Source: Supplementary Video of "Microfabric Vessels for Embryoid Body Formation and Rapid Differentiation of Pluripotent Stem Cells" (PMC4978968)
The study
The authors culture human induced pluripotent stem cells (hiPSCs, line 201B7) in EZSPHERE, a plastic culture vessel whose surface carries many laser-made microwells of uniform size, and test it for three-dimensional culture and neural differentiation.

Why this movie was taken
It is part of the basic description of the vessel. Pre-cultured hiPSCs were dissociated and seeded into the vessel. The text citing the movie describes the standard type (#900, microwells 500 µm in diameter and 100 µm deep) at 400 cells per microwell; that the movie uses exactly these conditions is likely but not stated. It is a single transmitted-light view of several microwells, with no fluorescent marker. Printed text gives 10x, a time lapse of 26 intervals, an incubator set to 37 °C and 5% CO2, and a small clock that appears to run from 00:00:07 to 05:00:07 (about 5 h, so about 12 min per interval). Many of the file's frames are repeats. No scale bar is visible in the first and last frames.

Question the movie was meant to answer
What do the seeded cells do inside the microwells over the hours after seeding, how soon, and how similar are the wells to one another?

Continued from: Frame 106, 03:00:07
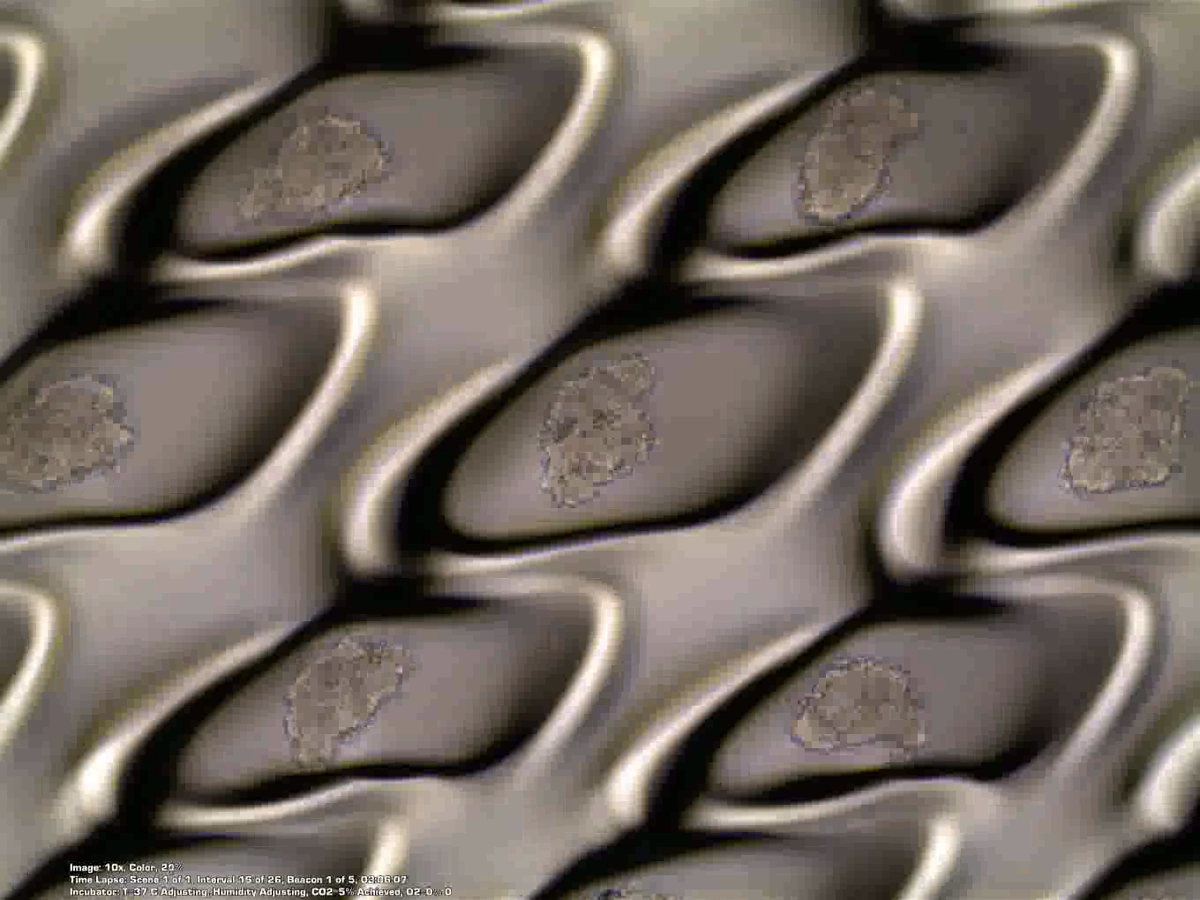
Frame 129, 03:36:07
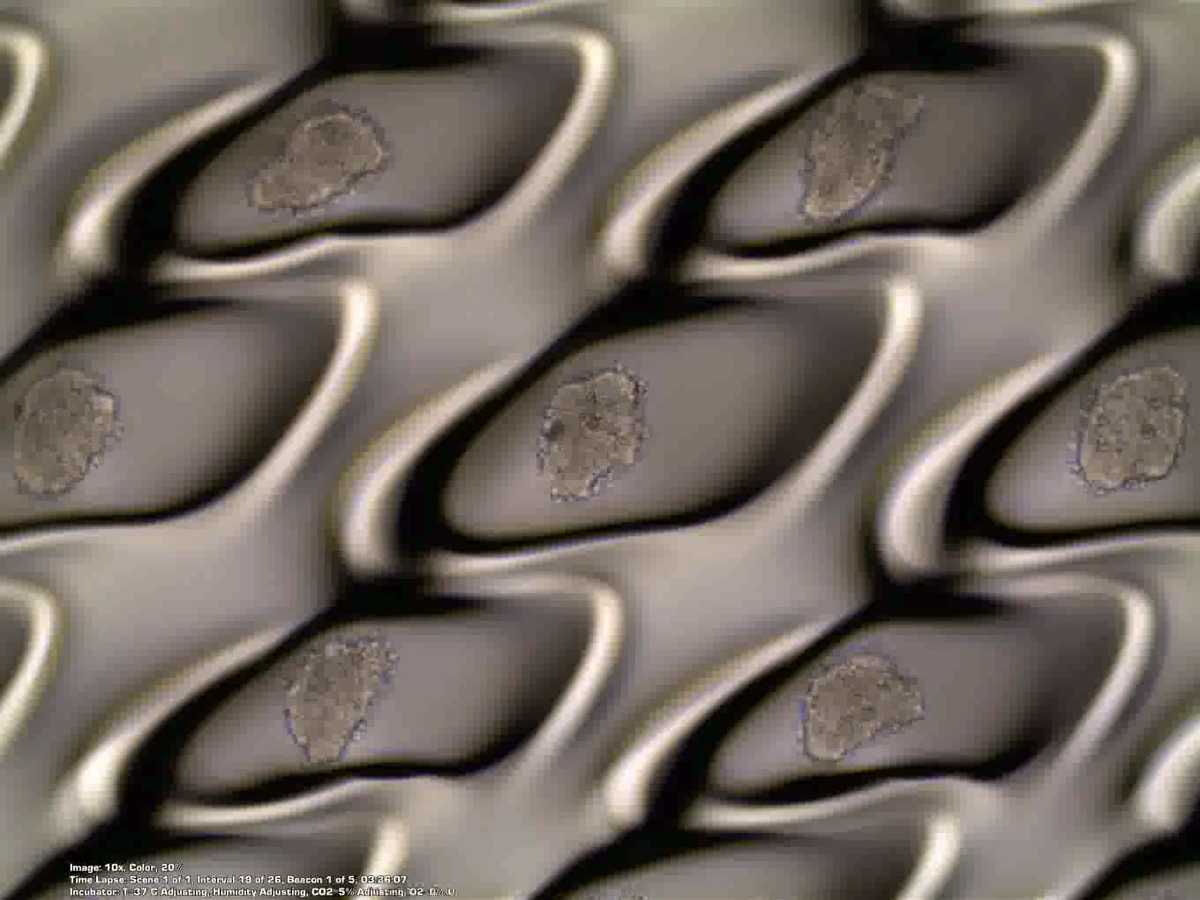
The hiPSC aggregates are now moving and reshaping as coherent bodies. The lower right one shows this most clearly: its trailing side lifts away from the near wall while the opposite end swings toward it, so the arched base now slants. The whole mass turns with its shape largely kept, mostly between about 03:12 and 03:24. That fits a last grip on the plastic giving way and stored tension turning the body, although sliding on the curved floor could contribute.

Projections are also absorbed. The central arm becomes a rounded lobe and then merges into a compact oval. The left-hand body rounds toward an oval while the nub on its free side shifts upward and flattens to a small corner, so that body may be turning slightly as well. The upper left tail becomes a broad, blunt end. Cadherin cohesion and cortical actomyosin tension would minimise exposed surface in this way.

The upper right waist largely fills, so its lobes are merging, but a ragged, flared end remains. The lower left stays wedge-shaped. From about 03:24 small beads stand out around a smoother border, most clearly on the central body. They are probably rounded or blebbing cells at the surface, so compaction is still incomplete and the wells are converging at different rates.

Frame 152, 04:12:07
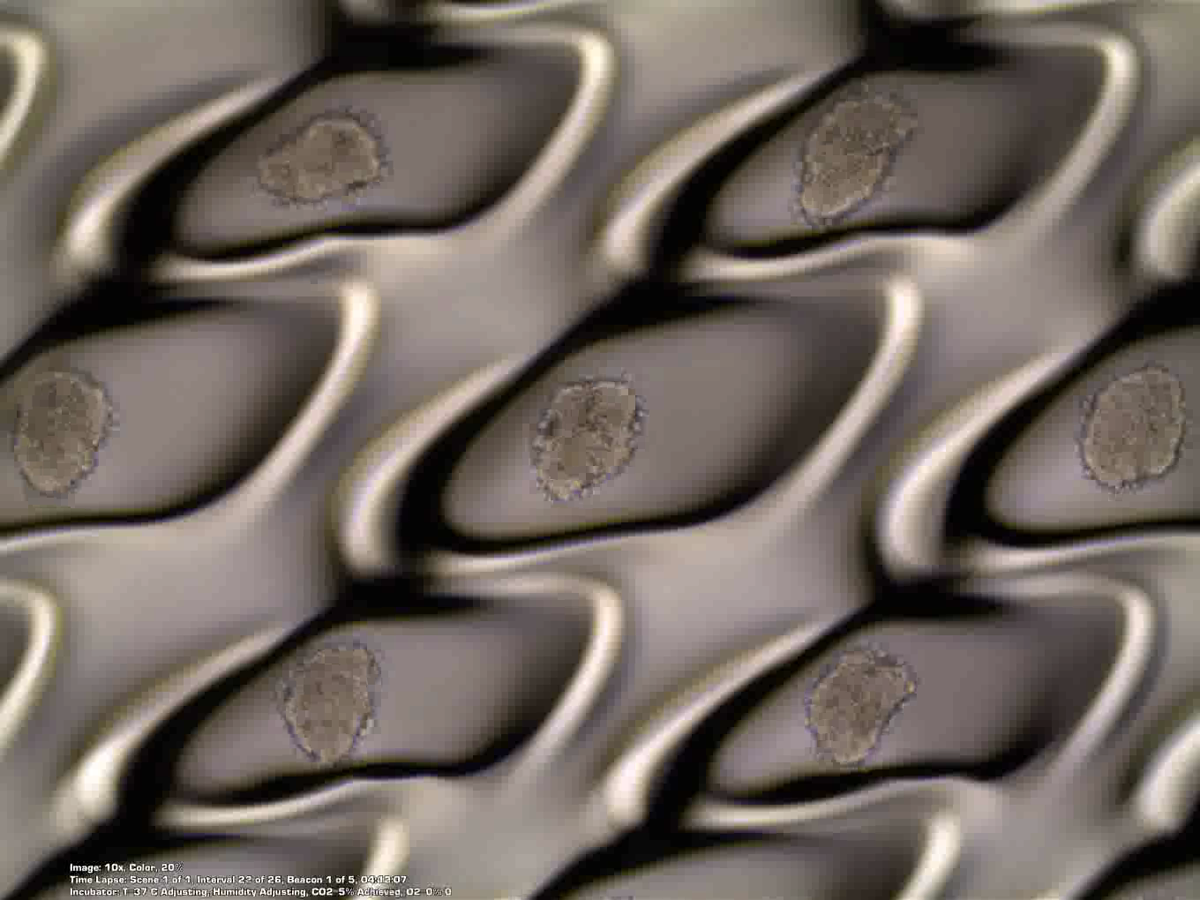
The hiPSC aggregates are converging on compact ovals, with little further loss of covered area. Cohesion and cortical tension are therefore mainly smoothing existing bodies. The lower left wedge, among the slowest to round, becomes egg-shaped as its flared upper end is absorbed. The upper left body shortens along its tail and broadens, and the upper right one draws its ragged end into a fuller oval. The central and right-edge bodies also become more regular.

The lower right aggregate keeps turning, mostly in one step between about 03:48 and 04:00, and its concave side now faces across the well. It becomes bean-shaped, so the arch is being lost more slowly than the body turns. That suggests the mass is held only weakly by the plastic and moves when a remaining contact slips.

The beaded fringe around a smoother inner border is now visible in several wells. These beads are probably rounded, blebbing or dying cells not yet integrated into the compacting body, but single cells cannot be resolved here. Differences between wells are narrowing, though none is a smooth sphere.

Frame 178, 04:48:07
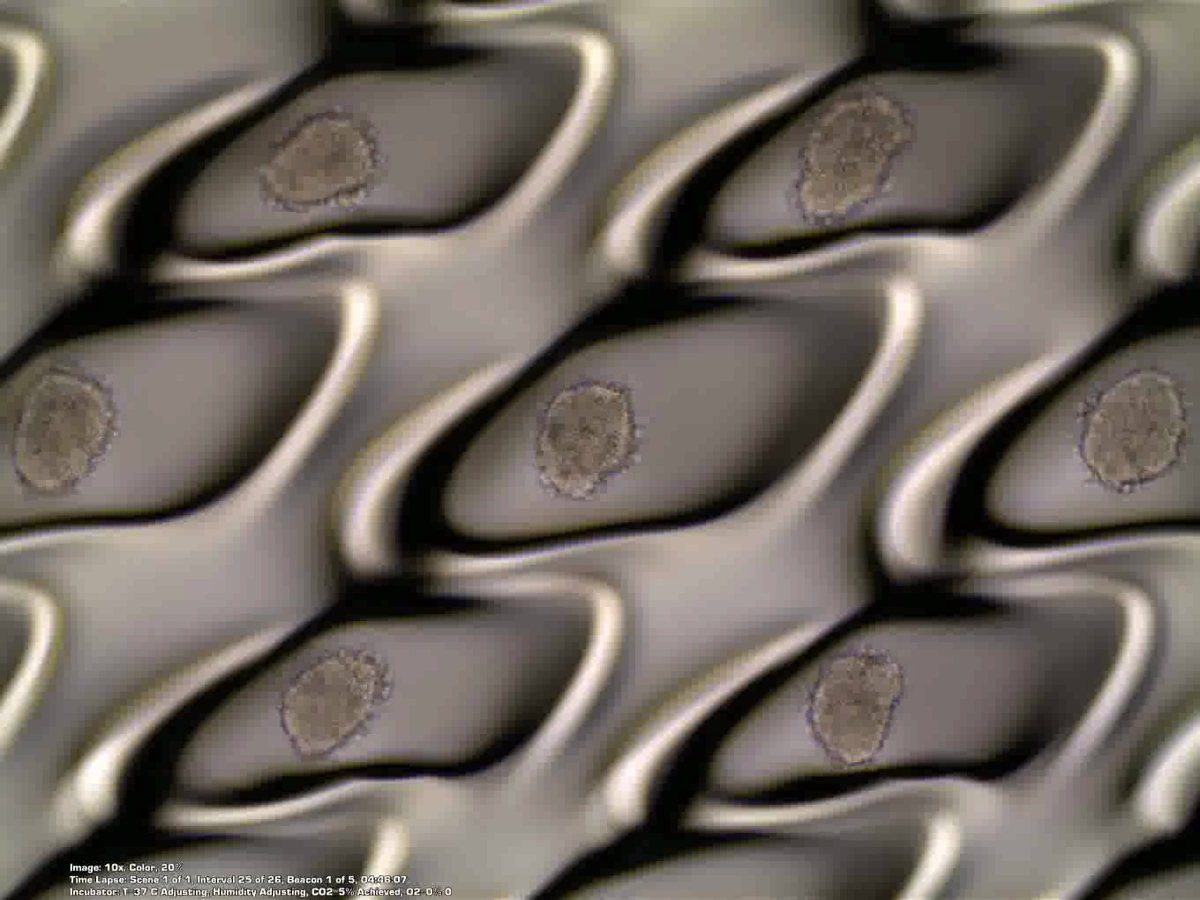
The hiPSC aggregates are now mainly rounding up, as expected when cadherin cohesion and cortical actomyosin tension act like surface tension on a body that can still rearrange. The lower right aggregate shows this best: its concave side, which outlasted its turning, fills progressively and leaves a blunt, upright oval. The central body loses its angular lower end and becomes nearly round, and the upper left becomes a fuller oval with a smooth edge along its upper side.

The lower left aggregate tilts as a whole midway through the interval and then holds its new angle, so it too is probably only weakly held by the plastic. Its beaded cells now form a loose cap at one end, perhaps because less cohesive or dying cells are left outside the compacting core.

The left-hand and right-edge bodies barely change, suggesting that they are near a temporary balance. The upper right remains elongated with a shallow waist, so its former lobes have not fully merged.

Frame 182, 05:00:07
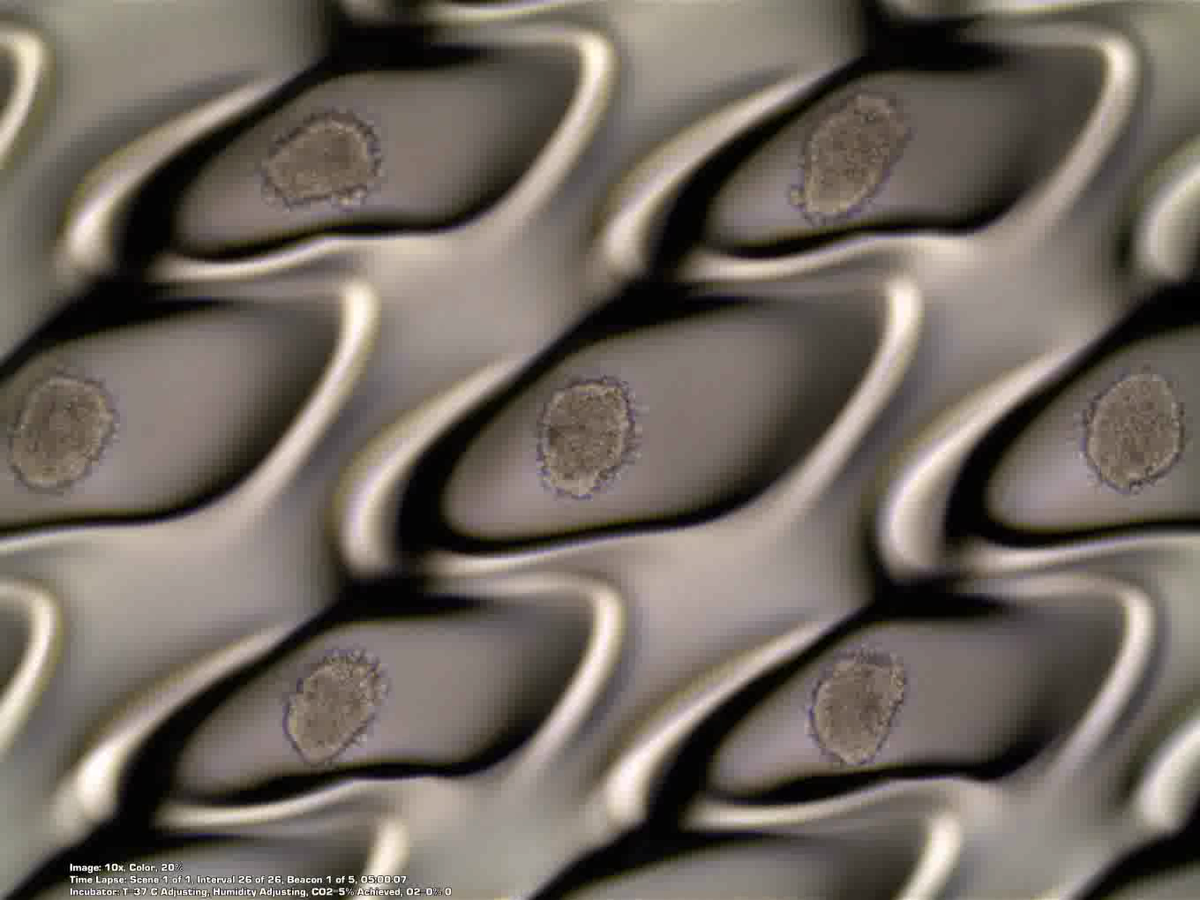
The hiPSC aggregates are now close to a temporary balance, making only small adjustments over this last interval of about 12 minutes. The clearest is in the upper right well, where the shallow waist fills and the two former lobes become one oval, with a small knob of cells still protruding at its lower end. Merging like this fits cells still rearranging under cadherin cohesion and cortical tension.

Rounding is not steady everywhere: the upper left body flattens along its lower side, where a few beads stand out, and the central one looks slightly more elongated. Slight turning of a non-spherical body or local cell rearrangement could explain both. Beaded cells, perhaps blebbing or dying, still fringe most margins.

Within five hours, then, each well in view has gathered its cells into one aggregate of broadly similar projected size. In the three wells that could be traced through, the aggregate covers only about a quarter of the floor that its cells covered at 12 minutes. Unless many cells were lost unseen, the body must now be several cells thick. Shapes still differ, and the movie cannot show viability, actual thickness or final sphericity.

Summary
Dissociated hiPSCs probably rebuild cadherin contacts and, through actomyosin tension, pull themselves into a compact body wherever they grip one another better than the plastic. At 00:00 round, separate cells carpet much of each well floor. By 00:12 most wells hold a cohesive sheet with a definite margin. By 00:36 to 00:48 the sheets shrink from opposite edges, and by 01:24 they contract as units, some with concave edges between lagging corners. In three wells that could be traced, the covered area falls to about 72% of its 00:12 value by 00:48, about half by 01:24, a third by 02:36 and roughly a quarter by 05:00. More than 90% of that loss is over by 03:00. Cells probably pack tighter and pile several layers thick, unless many are lost unseen. Around 02:30 the sheets have become coherent but irregular bodies with tails, arms and feet. From 03:00 rounding outweighs shrinkage: projections are absorbed, and the lower right body turns as a whole in two main steps, by 03:24 and by 04:00. By 05:00 each well well enough in view holds one compact, roughly oval aggregate with a bumpy fringe. The molecular mechanism is inferred, because nothing is labelled. ROCK inhibitors are commonly given to dissociated hiPSCs; whether one was present here is not stated, and it would lower the myosin tension assumed.

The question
The cells in each well gather into a single aggregate. Cohesion shows by 00:12, contraction is clear by 00:48 to 01:24, coherent bodies exist by about 02:36, and compact ovals by 04:12 to 05:00. The wells start at similar cell spacing, with roughly 200 to 300 cells visible in each complete well (00:00:07), and end with aggregates of broadly similar projected size (05:00:07). The traced wells lose area on nearly the same schedule. Their shapes and local timing differ: at 02:36 and 03:36 some are compact while others keep tails or flared ends. The movie answers what happens and how soon clearly. It answers uniformity only partly, since few wells are visible, there is no scale bar, shadowed walls hide some cells, and thickness, total cell number, viability and final sphericity cannot be measured.

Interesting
1. Fast area loss gives way to slower rounding. Contraction may be driven first by new contacts and cortical tension, then limited by cell rearrangement. The two phases are fairly clear, the cause uncertain. In mammary cell lines, spheroids also aggregate first and compact later, over 12 hours or more, and an E-cadherin-blocking antibody prevents them from forming (PMC6361217). Area and shape could be tracked here with E-cadherin and myosin reporters, with blebbistatin or E-cadherin-blocking antibody added at different times.

2. Corners and feet lag, then release in steps, and whole bodies turn. Weak, patchy grip on the plastic may store tension and set intermediate shapes. I am moderately sure; sliding on the floor could contribute. Varying the surface coating, blocking integrins or imaging the cell-plastic interface would test this.

3. A beaded fringe surrounds a smoother core from about 03:24 in the central well, is visible in several wells by 04:12, and persists. It could be dying or blebbing cells, or less cohesive cells sorted outward. The fringe is clear, its identity is not. Annexin V and a membrane-impermeant dye, pluripotency markers, confocal imaging, and comparison with and without ROCK inhibitor would distinguish these possibilities.

